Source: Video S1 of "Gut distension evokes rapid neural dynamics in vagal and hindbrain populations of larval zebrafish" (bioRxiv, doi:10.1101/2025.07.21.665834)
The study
The authors feed larvae nutrient-loaded fluorescent particles, deplete gut enteroendocrine cells genetically, and separately deliver liquids into the gut while imaging calcium in vagal and hindbrain neurons.

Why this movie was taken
Gut fluorescence was used to measure how much a fish ate, so gut motility had to be measured as a control, in fed and unfed fish of different genotypes. This example is a 9-day-old, unfed, wild-type larva. After a title card, the upper panel is a greyscale transmitted-light view in a circular field; no fluorescent marker is described. The gut is in view but is not outlined or labelled. The lower panel plots filtered pixel change (a.u.) against time, 0 to 300 s. In the matching figure, pixel change is summed within a hand-traced gut mask, divided by gut area, and low-pass filtered; whole-body movement can also affect it. Recorded at 10 frames per second, played at 100. No scale bar is visible in the frames supplied.

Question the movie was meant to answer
How does the gut region move over about 5 min, and how does the pixel-change trace relate to what is seen?

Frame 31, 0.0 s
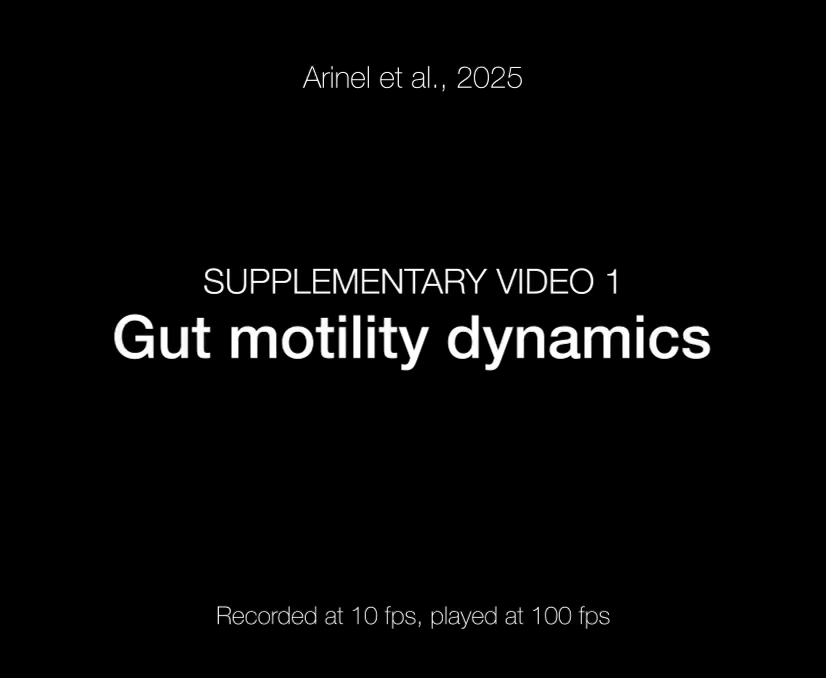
The system is the intestine of a 9-day-old zebrafish larva: a simple epithelial tube, with absorptive enterocytes and scattered enteroendocrine cells, wrapped in circular and longitudinal smooth muscle. From other work, interstitial cells of Cajal pace slow rhythmic contractions in this muscle, and enteric neurons coordinate them into waves that travel along the gut, toward the tail in the mid and hind intestine and often toward the head in the anterior bulb. In larvae of this age such waves typically recur about once or twice a minute. They mix and move the contents, and they continue in an empty gut. Enteroendocrine cells sense nutrients and can modify motility through serotonin and peptides, which is why the authors need this control: if genotype or feeding altered motility, particles could be retained or expelled differently, and gut fluorescence would misreport intake.

This unfed wild-type fish should therefore show baseline motility without a meal. Pixel change will report how much tissue and contents move inside the gut mask, but not wave direction or contractile force, and body movements could add to it. The opening frame is only a title card giving a tenfold speed-up, so the state of the gut cannot yet be judged.

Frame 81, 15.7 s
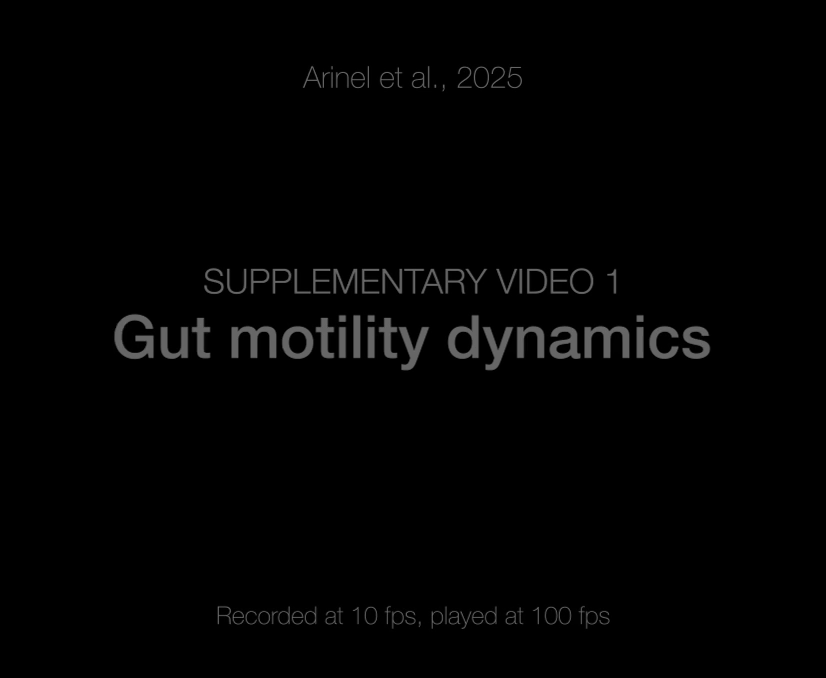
The larva's gut is still out of sight: the title card only fades over this interval, so nothing can be said yet about contraction, rest or wave direction. The elapsed 15.7 s is title-card time rather than recorded physiology, so it should not be counted as a quiet period of the gut; the plot's own 0 to 300 s axis will be the clock to trust once the fish appears.

That clock matters for reading the muscle. If waves recur about once or twice a minute, as reported in other larvae, a 5-minute recording should hold roughly five to ten cycles, enough to tell a regular pacemaker-driven rhythm from isolated contractions. At tenfold speed each cycle would pass in only about 3 to 6 s of viewing, so slow smooth-muscle waves will look brisk, while a brief body twitch will appear as an almost instantaneous jump.

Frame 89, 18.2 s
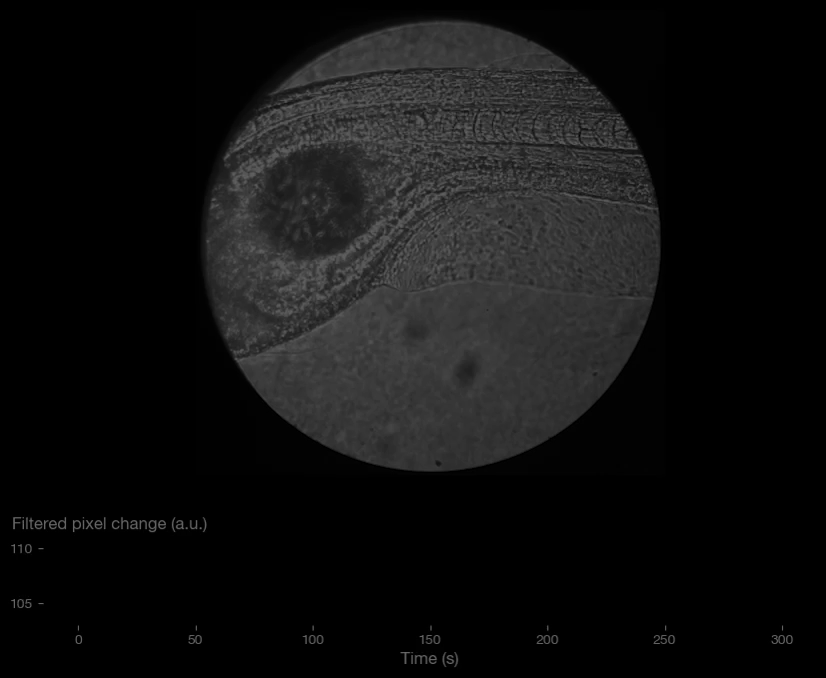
The larva's gut is now in view, but a single still cannot show whether its muscle is contracting, and the trace has not started. The head lies toward the dark, rounded body, which is probably the gas-filled swim bladder, dark because gas refracts light strongly and pigment cells overlie it. The intestine probably runs beneath it from the wider anterior bulb, then narrows and climbs obliquely to lie under the notochord and trunk muscle. The translucent tissue below the narrower gut is most likely the preanal fin fold, not gut.

This anatomy provides an internal control. Smooth-muscle waves should shift the gut wall and folds while the notochord and swim bladder margin stay still, whereas a trunk twitch would displace them all together. The plot's labelled range, about 105 to 110, suggests that motility will appear as small modulations on a large baseline, to which camera noise probably contributes, so a high value alone will not mean strong contraction.

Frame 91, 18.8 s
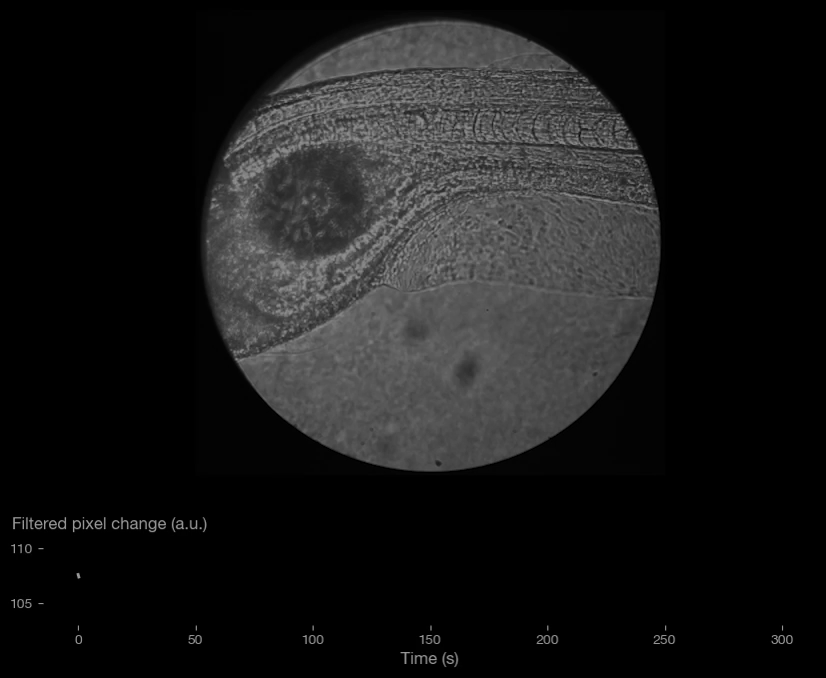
The gut shows no resolvable contraction yet: the folds of the probable bulb and the narrower intestine behind it keep their positions relative to the notochord, swim bladder and fin fold. The whole fish, gut and trunk alike, looks brighter only because the picture is still fading in. The trunk muscle has not twitched either, since the body outline is unchanged.

The trace has just begun, covering only about the first second of recording, and it starts near 107 to 108 with a slight fall. A mid-range value alongside a gut with no obvious movement fits the earlier suspicion of a large non-contractile baseline, although small wall movements could be missed in stills. The fall cannot be read as muscle relaxing: one second is a tiny fraction of the usual cycle of slow waves in larvae, and low-pass filtering can distort the start of a record. Whether this gut is between waves or partway through one remains open.

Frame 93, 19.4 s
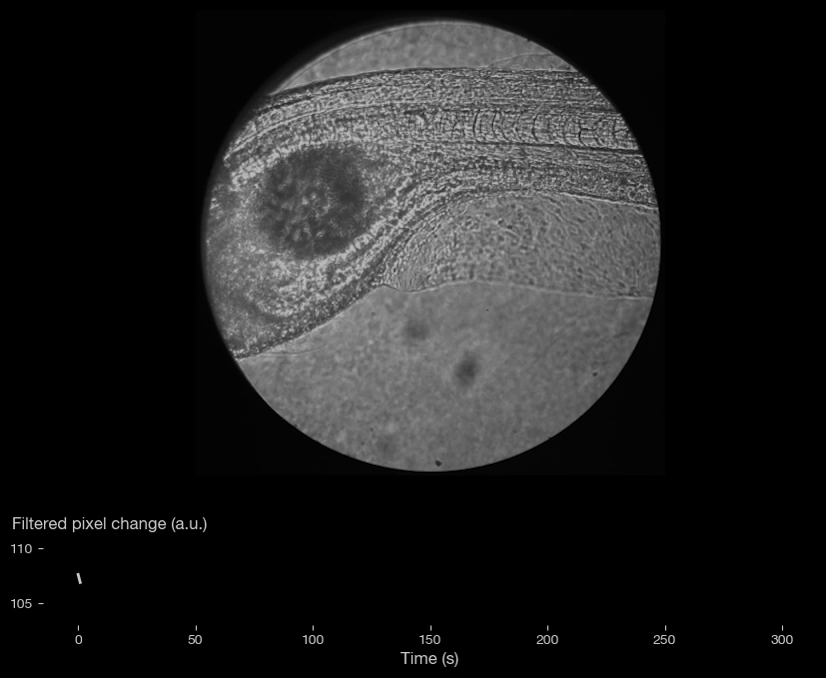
The gut muscle makes no visible contraction here. The folds of the probable bulb and the narrower gut behind it keep their spacing and shape, and the notochord and swim bladder margin stay in register, so the trunk has not twitched either. The tissue brightens along with the empty surroundings as the fade-in continues, so this is not a change in the gut.

The trace nevertheless falls from about 107.7 to just under 107 within roughly its first second. That is under 1% of the total but a sizeable step on this narrow scale. It could mean gut-wall movement too small to see is slowing, perhaps late in a contraction, or it could be a filter start-up effect; continued decline toward a trough followed by a rise would favour real motility. The trace advances at about the same rate as the frame times, so differences between these times can be read as seconds of gut activity, with the recording's zero near 18 s.

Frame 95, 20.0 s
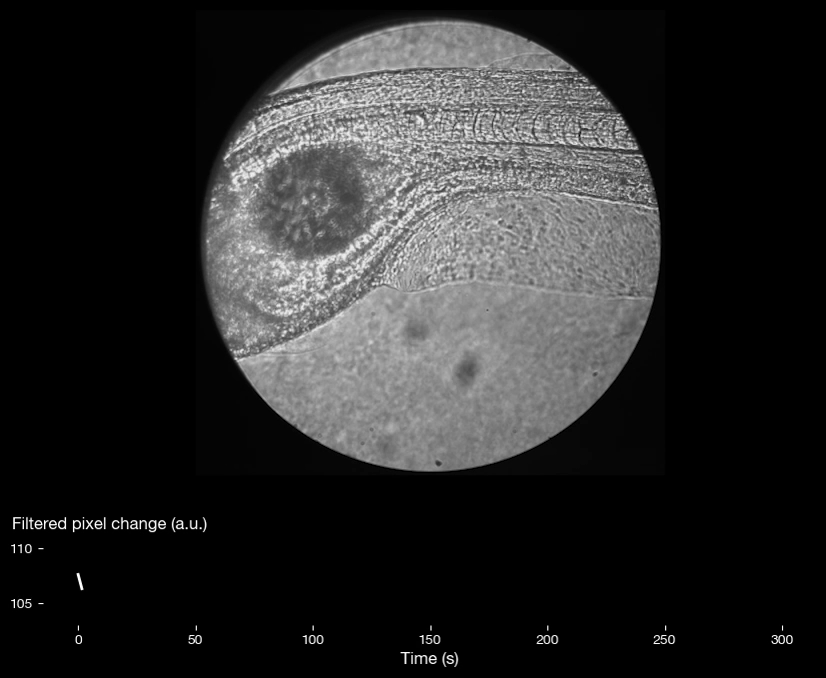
The gut wall still makes no resolvable contraction. The folds of the probable bulb and the narrower intestine behind it hold their shape and spacing, and the notochord, swim bladder and fin-fold edge stay in register, so trunk muscle is not moving the gut either. The fish brightens together with the plot's lettering, which marks this as the end of an editing fade and not a change in tissue or a likely source of the trace's fall.

Pixel change keeps dropping, from just under 107 to about 106.2, at a roughly steady rate since the start. If this reflects the gut, it means wall or contents are moving less from frame to frame, probably as a small contraction or relaxation slows; it does not show which, because both shift pixels. Filter start-up remains possible. At under 2 s, the record is still far too short to reveal a slow-wave cycle.

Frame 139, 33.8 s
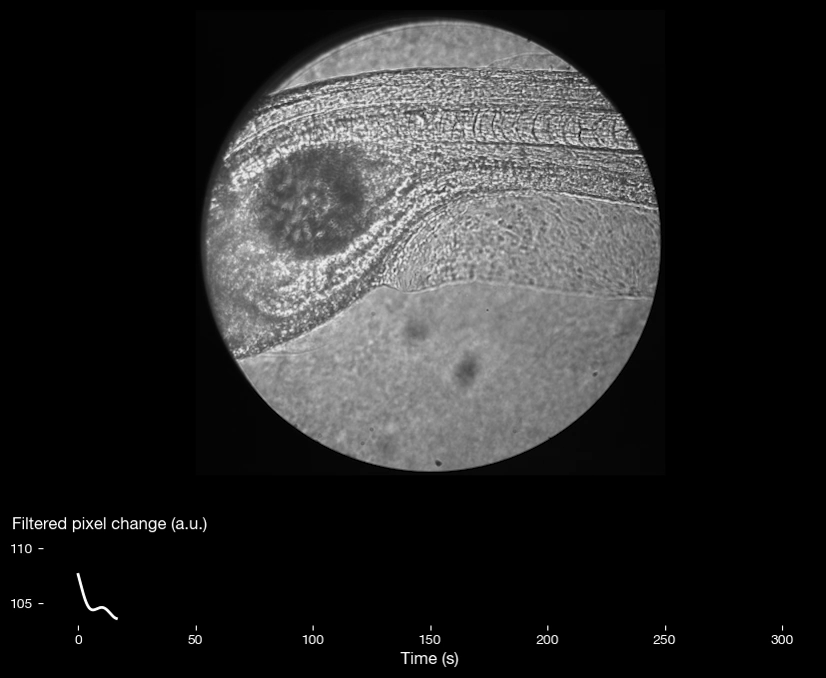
The gut contracts here, within the first seconds of the interval. At about 3 to 5 s on the plot the dorsal and ventral walls of the upper oblique gut, behind the swim bladder, close slightly toward each other, while tissue shifts headward on one side and tailward on the other. That is what a ring of circular muscle does when it narrows and squeezes tissue and contents out both ways. The notochord and fin fold stay still, so this is gut muscle and not a trunk twitch. The walls move only a few percent of the gut's width. Weaker movement then reaches the bend where the gut turns straight under the trunk, by about 14 s, and the oblique gut falls quieter.

Pixel change falls steeply to about 104.4 by 6 s, rises by only a few tenths near 10 s, then slides to about 103.6 by 16 s. The steep fall runs straight through the contraction, so it is not a sign of rest, and the start of this filtered trace is a poor guide to the muscle. The later slide fits an oblique gut between contractions. One contraction does not yet give a cycle.

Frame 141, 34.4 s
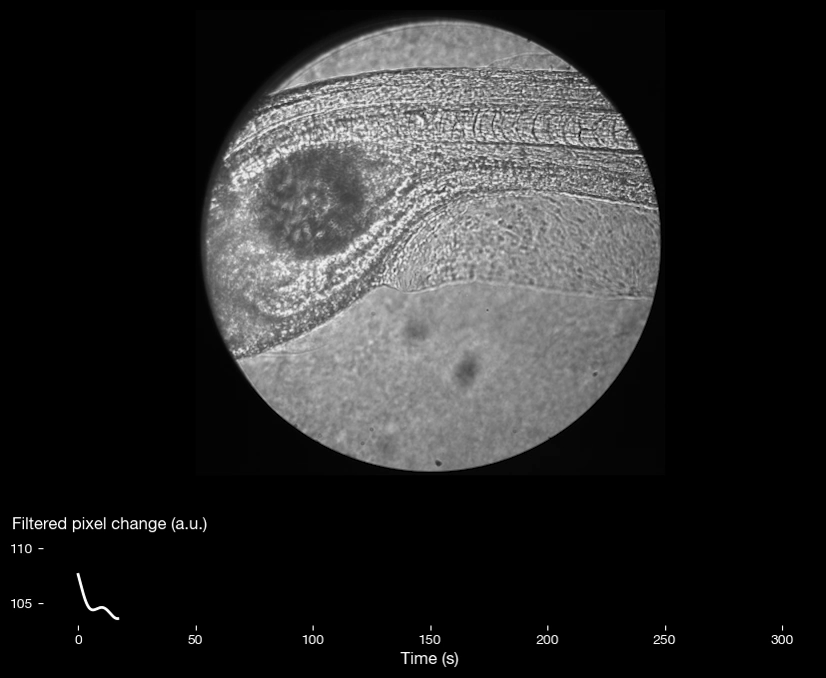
The gut stays quiet over this half second: no contraction moves along the probable bulb or the narrower intestine, whose folds keep their spacing, and trunk muscle is still too, with the notochord and swim bladder margin in register.

Pixel change stops falling and levels off near 103.6 at about 17 s, the lowest value so far. The gut is therefore probably at or near the bottom of its lull, with the remaining signal mostly a baseline from camera noise and perhaps small movements, such as blood flow nearby, that stills cannot resolve. Low pixel change means little movement, not necessarily relaxed muscle, since a steadily held contraction would also score low. Half a second of flat, smoothed trace cannot establish a turning point; a rise accompanied by gut folds shifting against a still notochord would show that smooth muscle is becoming active again.

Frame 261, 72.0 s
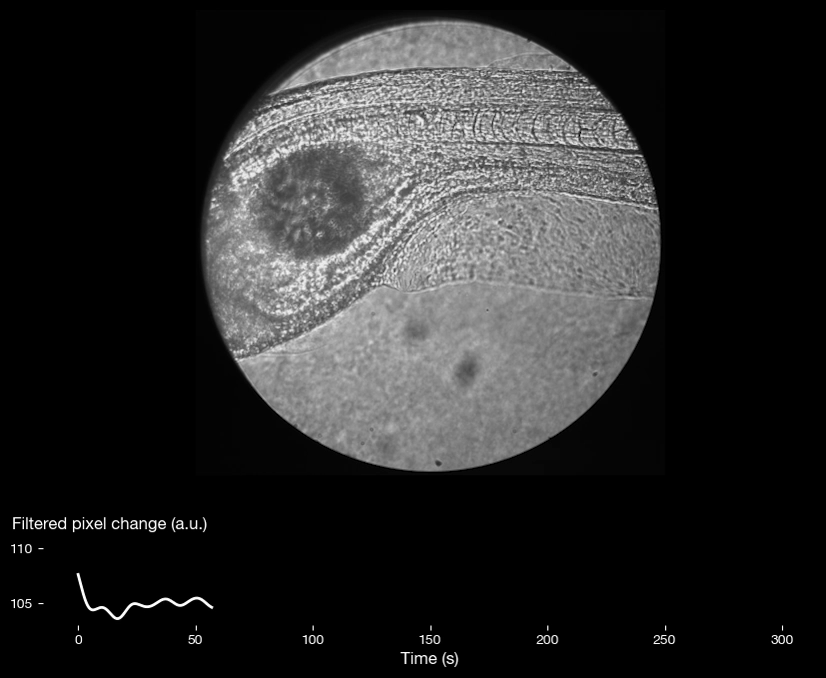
The first contraction's movement passes on into the straight gut under the trunk, and about 50 s after it began the upper oblique gut contracts again. Between about 20 and 45 s on the plot a weak band of wall movement creeps tailward along the straight gut while the oblique part is nearly still. Then, at 52 to 56 s, the walls of the upper oblique gut close toward each other at a point that shifts a little tailward, and tissue is displaced headward before it and tailward behind it. The notochord and fin fold stay in register, so this is gut muscle.

A repeat after about 50 s lies within the reported rate of one or two waves per minute and is what pacemaker-driven muscle would give, although one interval is not a rhythm. Slow tailward spread is the direction expected of peristalsis in this part of the larval gut [PMC5130169].

Pixel change climbs from its trough near 17 s to about 105 by 24 s, then peaks near 37 and 51 s at 105.4 to 105.5 before falling to 104.6. Only the 51 s peak lies close to a strong contraction. The 13 to 14 s spacing of the bumps therefore does not count gut cycles, and low-pass filtered noise or small drifting movements may make the others.

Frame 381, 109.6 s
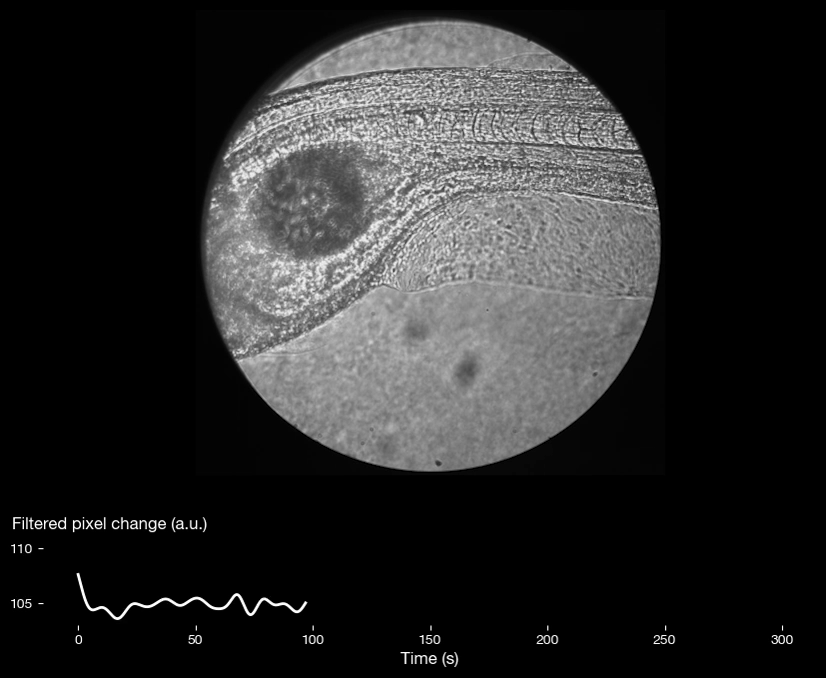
The larva twitches once and its gut contracts locally, and the two must be separated. At about 68 s on the plot, trunk muscle, notochord, fin fold, swim bladder and gut all jump headward together within 0.7 s and return most of the way within the next 0.7 s, leaving the body slightly nearer the head and the swim bladder mottling rearranged. That is trunk muscle. Around it, with the trunk still, weak wall movement creeps tailward along the straight gut from about 64 to 90 s, probably the continuation of the contraction at 52 to 56 s. At 88 to 91 s the gut narrows briefly near the bulb, and by 97 s the upper oblique gut starts to move again.

Pixel change peaks near 68 s at about 105.8, with dips near 60 and 73 s on either side, then returns to about 105.4 near 79 s, makes a weaker bump near 87 s and dips to 104.3 near 93 s. The 68 s peak is therefore mainly the twitch. The dips flanking it, and perhaps the 79 s bump, are probably ringing of the low-pass filter. The 87 s bump lies close to the contraction near the bulb. Irregular peak spacing in this stretch does not show irregular gut muscle, because body movement and filtering are mixed in.

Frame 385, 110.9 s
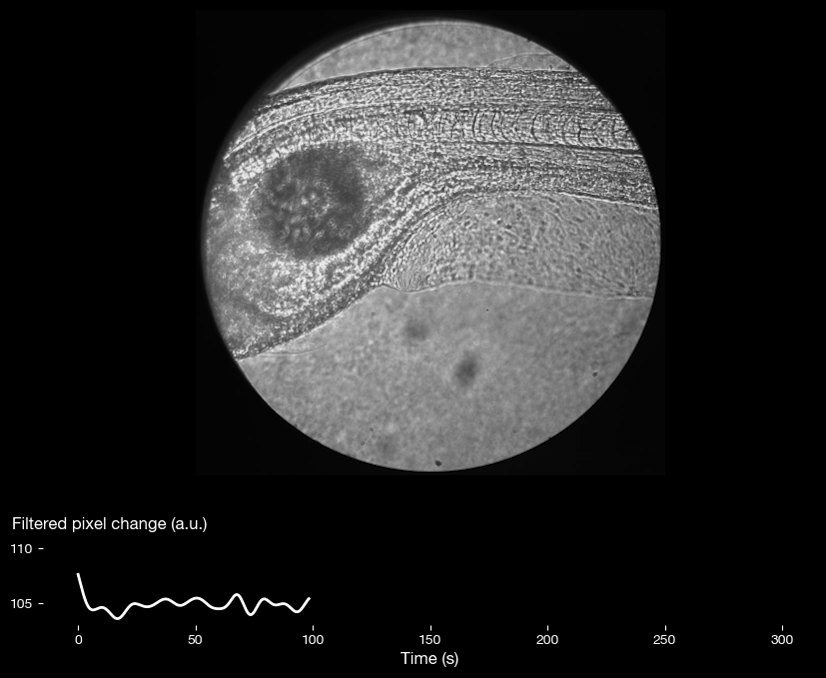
The upper oblique gut is contracting again, about 45 s after its last strong contraction. Its dorsal and ventral walls edge toward each other behind the swim bladder, and the tissue on the head side is drawn slightly headward, while the notochord and fin fold do not move at all. Circular muscle is therefore acting locally, without help from a trunk twitch. The narrowing is too slight to stand out in a single still.

Pixel change climbs from about 105.1 to 105.5, continuing the rise from the dip near 93 s and reaching the height of most earlier peaks. This time the rise accompanies real wall movement, so at least part of it probably reports gut muscle. Three strong contractions of this segment, spaced about 45 to 50 s apart, begin to look like a regular rhythm.

The plot now reads nearly 99 s, so my earlier fixed zero near 18 s was wrong: the trace runs slightly faster than the frame labels, and gut timing should be read from the plot.

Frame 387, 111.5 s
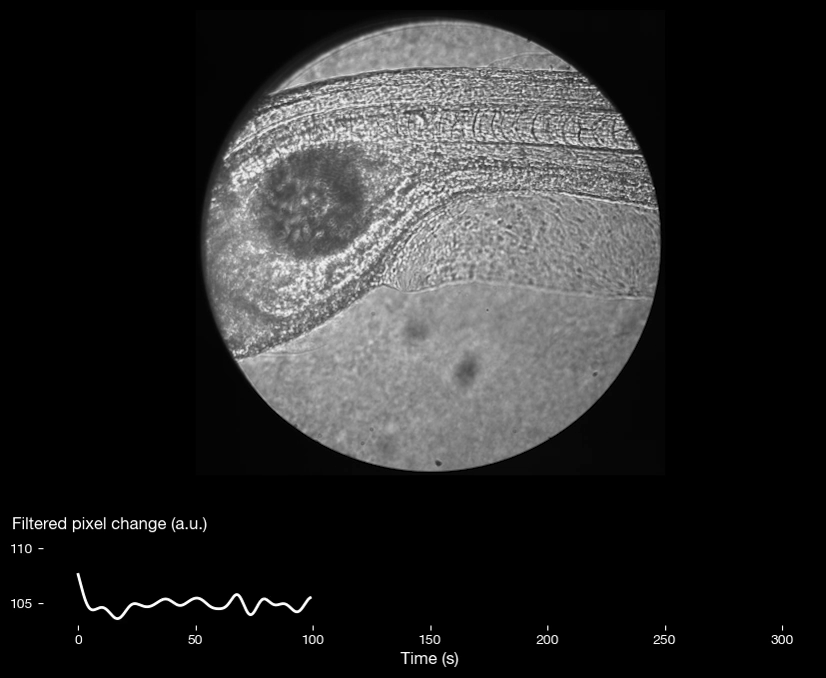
Two things happen together in this half second: the upper oblique gut goes on narrowing, and trunk muscle gives a very small twitch. The trunk, notochord and fin fold shift slightly tailward while the swim bladder barely moves. The shift is several times smaller than the twitch near 68 s, so it is easy to miss. The gut walls still close toward each other behind the swim bladder, as they did just before the twitch, so the contraction does not depend on it.

Pixel change edges up only from about 105.5 to 105.6, and its slope is flattening near 99 s on the plot. This crest therefore mixes gut contraction with a little body movement, and its height cannot be assigned to either. A flattening slope does not mean the muscle is relaxing, because the rate of tissue movement can level off during either shortening or relaxation.

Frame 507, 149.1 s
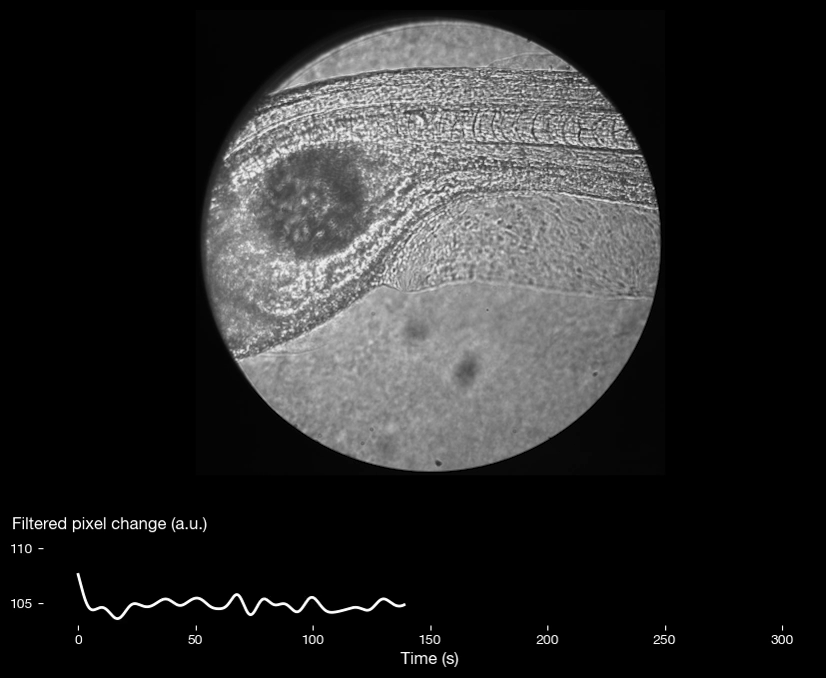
The contraction spreads away from where it began in both directions, then the oblique gut rests. Within the oblique gut the point of closest walls moves headward, from behind the swim bladder at 99 s on the plot to near the bulb end by 108 s. Meanwhile weaker wall movement advances tailward into the straight gut, reaching successive parts at about 104, 114 and 120 to 135 s, roughly one gut width every 6 to 8 s. The notochord and fin fold hold position after the small twitch, so the body does not carry this. Other larvae likewise show headward waves in the bulb and tailward waves starting at the bulb-intestine junction [PMC5130169]; the first would churn contents in the bulb and the second would move them on, though no contents can be followed here.

Pixel change peaks near 99 s at about 105.6, falls to 104.2 by 108 s, makes a weak bump near 118 s, then peaks near 130 s at 105.4 and settles to about 104.9. The second headward contraction, at 107 to 108 s, falls in a trough, and the 130 s peak comes while the oblique gut is quiet. The trace therefore follows this muscle only loosely.

